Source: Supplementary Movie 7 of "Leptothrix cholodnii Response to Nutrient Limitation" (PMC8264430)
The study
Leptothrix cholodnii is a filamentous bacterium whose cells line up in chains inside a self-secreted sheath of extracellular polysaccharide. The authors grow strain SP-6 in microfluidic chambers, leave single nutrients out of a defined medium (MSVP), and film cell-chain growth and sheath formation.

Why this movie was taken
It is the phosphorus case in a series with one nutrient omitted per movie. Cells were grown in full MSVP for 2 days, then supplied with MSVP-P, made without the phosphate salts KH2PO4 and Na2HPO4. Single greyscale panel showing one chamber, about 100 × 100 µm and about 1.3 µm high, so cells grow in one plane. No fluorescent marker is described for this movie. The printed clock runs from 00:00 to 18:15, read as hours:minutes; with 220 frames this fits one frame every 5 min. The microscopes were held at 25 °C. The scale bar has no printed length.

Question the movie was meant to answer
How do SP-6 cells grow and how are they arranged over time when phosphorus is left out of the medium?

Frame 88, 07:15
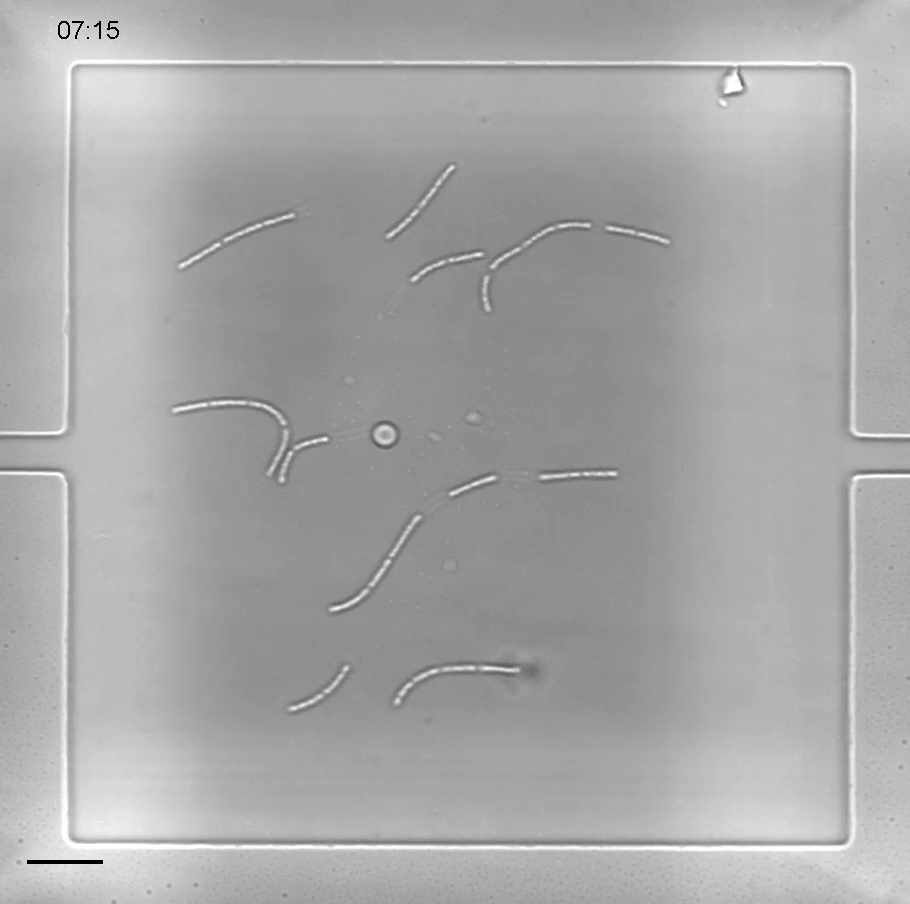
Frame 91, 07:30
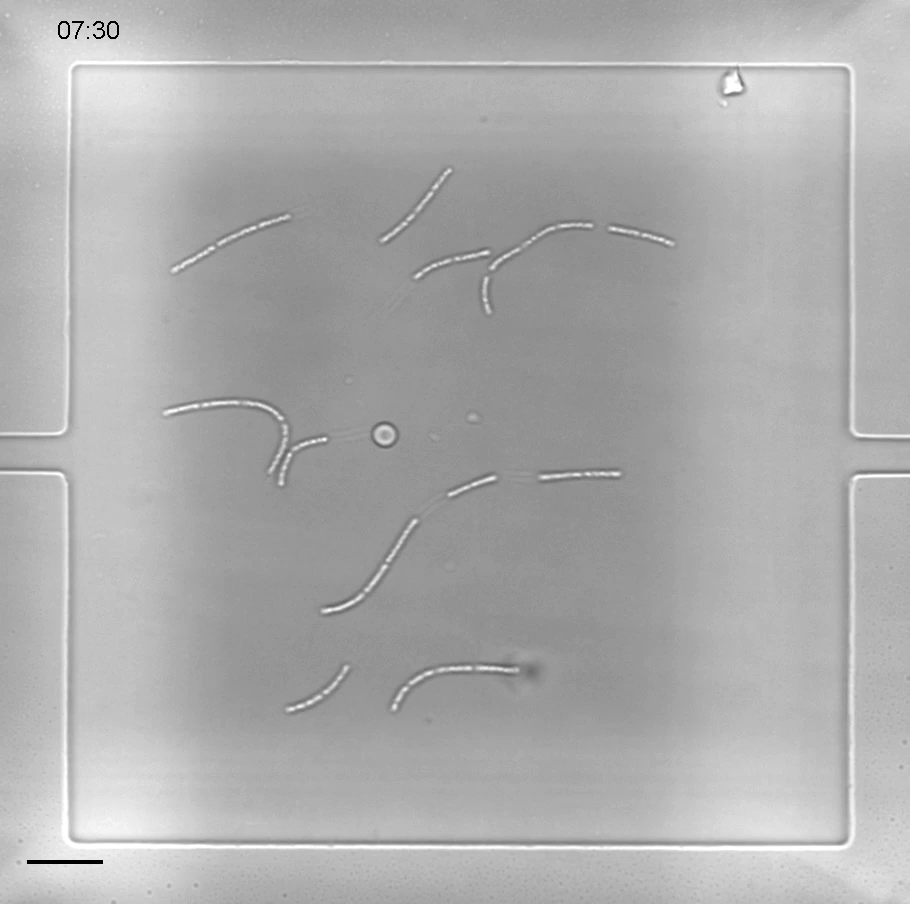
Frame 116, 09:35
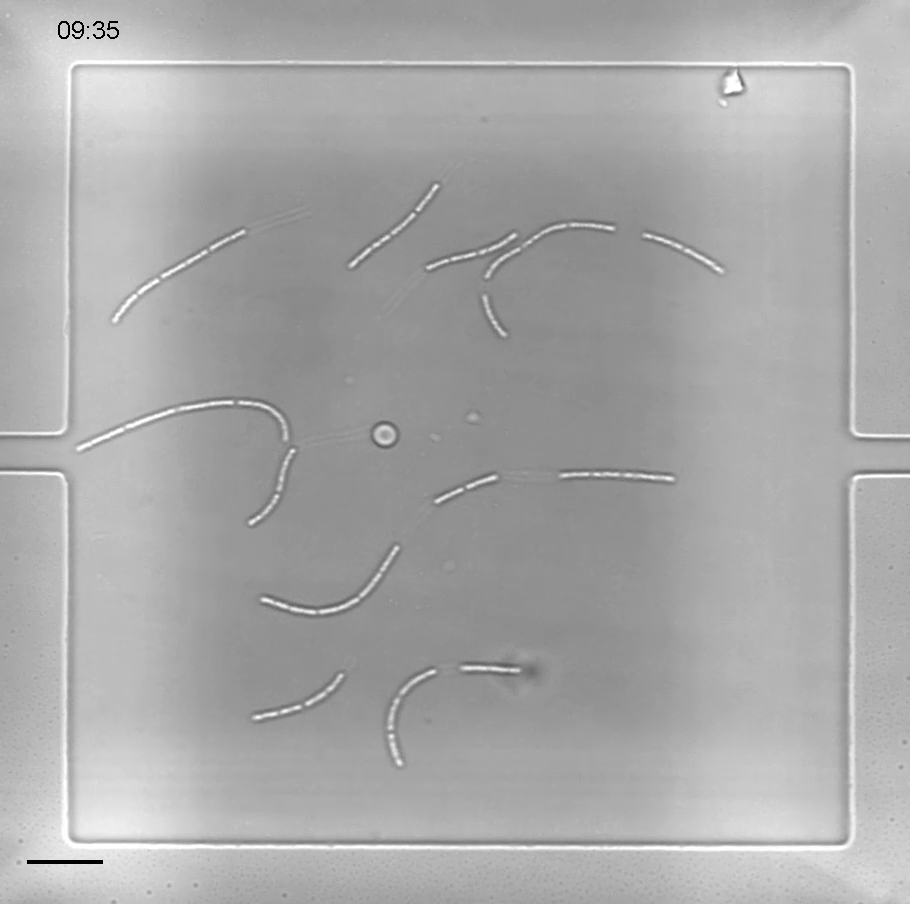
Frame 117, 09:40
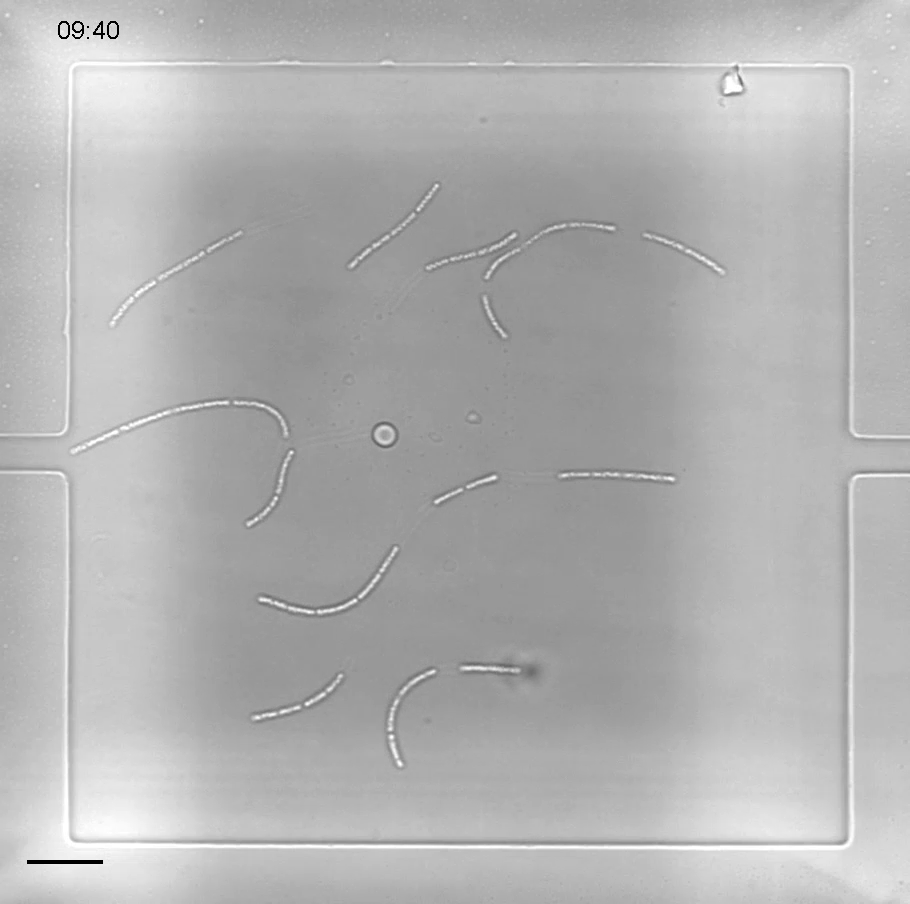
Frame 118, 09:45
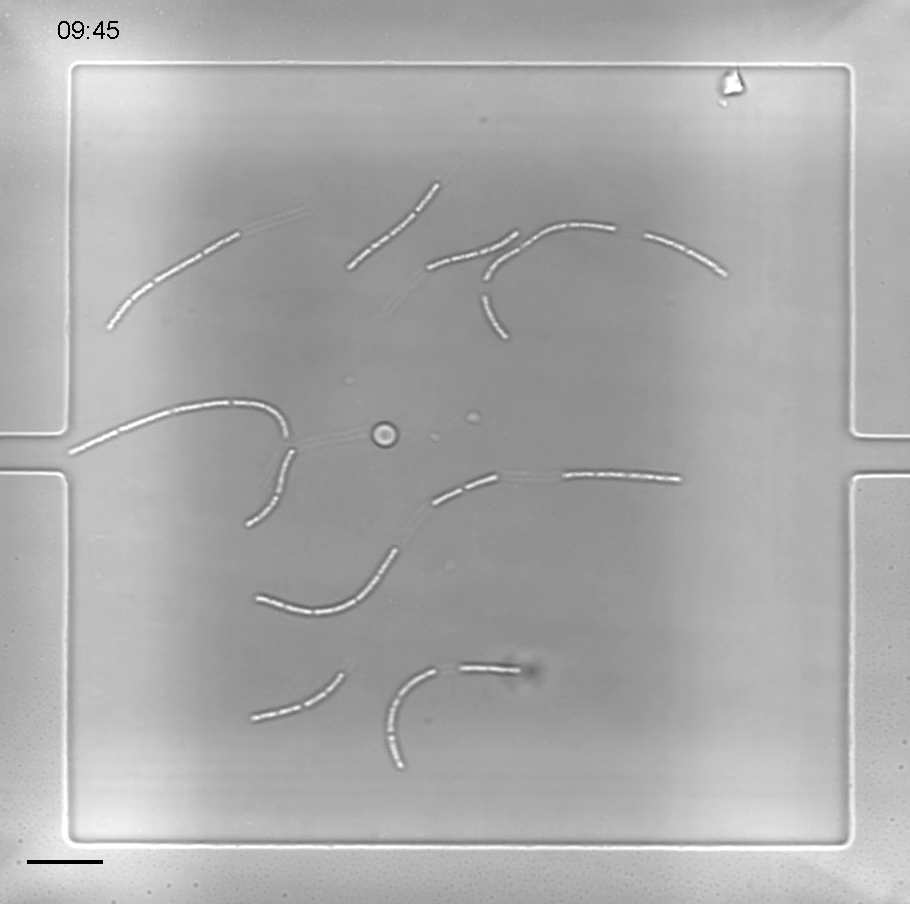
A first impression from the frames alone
Sliding speeds up while growth slows. Seen: the wall-lined gap behind this segment grows from about 5-6 µm (07:15) to 7-8 (09:35), 15-16 (12:05), about 27 (16:05) and nearly 40 µm (18:15). That is roughly 1 µm/h at first, 3-4 µm/h in the middle and about 5 µm/h at the end. Over the same period, length doubling slows from about 4 h to 12-25 h. Growth pushing should weaken as growth slows, and the partner across the gap is too far away to push. Inference: movement has become uncoupled from biomass growth, for example because carbon that cannot become biomass goes into secreted polysaccharide that propels cells, or because starvation induces gliding. A caveat is that the late part lies at or in the side channel, where local flow could add to the speed.

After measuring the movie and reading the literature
Bacterial chains keep sliding as growth slows
In one film without phosphorus, five pieces of a sheathed bacterium whose relative growth became 1.6 to 2.7 times slower kept sliding outward at roughly 1 to 4 micrometres per hour, while two other pieces stopped and a strong speed-up was seen mainly where a chain's front had left the chamber; what drives the sliding was not tested.

The cause of the movement is untested: no beads, no view of the channel outlets, no measure of secretion, no phosphate add-back. What follows is what the pixels show.

Leptothrix normally lengthens like a train pushed from within: one end stays fixed and the tip advances. In the 10.5 h full-medium movie trailing ends moved no faster than 0.09 µm/h (0 of 11 windows above 1 µm/h). Without phosphorus, chains split into groups separated by empty, wall-lined sheath. What moves a group with nothing behind it to push on?

The first reader's gap sizes are right: 5.5, 7.9, 15.7, 26.7 and 38 µm. It is true sliding, since rear, tip and septa shift together while the facing end stays still. But it is stop-and-go: a burst at 06:15-07:10, a pause, then 2.6-2.8 µm/h until 15:15 with one pause. Only then does it step up to 4.5-6 µm/h, as the tip, in the channel since about 14:05, leaves the image. Doubling time slows from 4 to about 8 h while measurable; absolute elongation hardly changes. The 12-25 h figure is not confirmed for this segment.

Of 11 pieces tracked, five had relative growth slow 1.6-2.7 fold while sliding. All five kept at least 79% of their first speed, and four ended 1.2-1.9 fold faster, irregularly. Against this, two pieces stopped at unchanged growth rate, one hardly slid, and fewer windows moved at the end (5 of 23). Absolute elongation was near constant in the five, so traction tied to biomass made per hour is not excluded, although speed does not scale with it across pieces. Pooled windows show no link to growth rate (Spearman -0.13, P=0.39), but they are not independent.

One-way flow through the chamber is unlikely, because chains leave by both sides and bursts are not synchronous. Flow at the outlets remains the leading account of the late speed-up: the left chain is also fast after its front has gone, and one chain returns inward at about 18 µm/h.

Other movies: vitamin 7/49 and carbon 8/138 windows slide, nitrogen 0/70 although growth nearly stops, from few filaments.

The paper describes forward movement on an EPS track, gaps, occupancy and a reversing group; I found no speeds against growth, but Supplementary Figs 4-6 could not be opened. Nearest other paper opened, PMC5037351, already has stop-and-go multicellular fragments of unknown drive. New is only the measured persistence, in five pieces of one movie. Beads at the outlets would decide the late step.

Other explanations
1. Flow in or beyond the side channel pulls the exited front. For: the rise to 4.5-6 µm/h starts as the tip leaves the image; the left chain is also fast after its front left view (about 6.5 then 4.3 µm/h, by eye); a chain returns inward through the left channel at about 18 µm/h (155 px, frames 207-220). Against: sliding at 2-3 µm/h exists hours earlier in the open chamber. About 60% for the last 3 h, <10% for the rest.
2. Growth pushing on a neighbour. Against: no contact across 5-38 µm. About 5%. A swelling EPS gel in the empty sheath could transmit a push: 15%, untested.
3. Traction or secretion tied to absolute growth. For: absolute elongation is nearly constant while speed is held. Against: across pieces, K and G slide at 2-3.7 µm/h with only 0.5-0.8 µm/h elongation while D has 1.6-2.1 at similar speed; E and G stop while elongation continues. 30%.
4. Pressure pulses: bursts not synchronous. <5%.
5. General starvation switches on gliding. Against: nitrogen omission nearly stops growth (median doubling >40 h after 12 h) with 0/70 sliding windows, though from very few filaments. A P-specific response is open, 15%.
6. Tracking or drift artefact: excluded for the target by drift <=0.15 px and the kymograph.

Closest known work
PMC8264430 (opened): same movies; forward movement on an EPS track, gaps and occupancy reported; speed against growth not. PMC5037351 (opened): nearest other paper; OUMS1, closely related to SP-6, multicell-ensheathed fragments move rapidly with intermittent short breaks, driving force unknown; it cites L. ochracea cells rapidly leaving sheath behind at the trailing end. Same: stop-and-go multicellular movement and emptied sheath. Differs: rich medium, free fragments, seconds to minutes. Left as new: only the measured persistence of slow in-sheath sliding in 5 of 5 pieces with slowing growth. PMC3060100 (search abstract only): over 90% of L. ochracea sheaths empty. PMC3762822 (search abstract only): phosphate-starved Pseudomonas pstS mutant hyper-swarms. Kunoh 2020 on SP-6 was not found in the open collection and is unchecked; it could already contain this.

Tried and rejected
First kymograph band missed the target, redone. First piecewise fit crashed, redone. Negative elongation after frame 184 is the tip leaving the image; discarded. Septum tracking after about frame 198 jumped; discarded. Synchronous-pulse idea rejected. Drift rejected. General starvation trigger weakened by the nitrogen movie. My first draft said pieces 'do not clearly speed up'; the piece counts show 4 of 5 end modestly faster, so this was narrowed. Movie counts pool few filaments and inner with outer pieces, so they show presence or absence, not frequency.

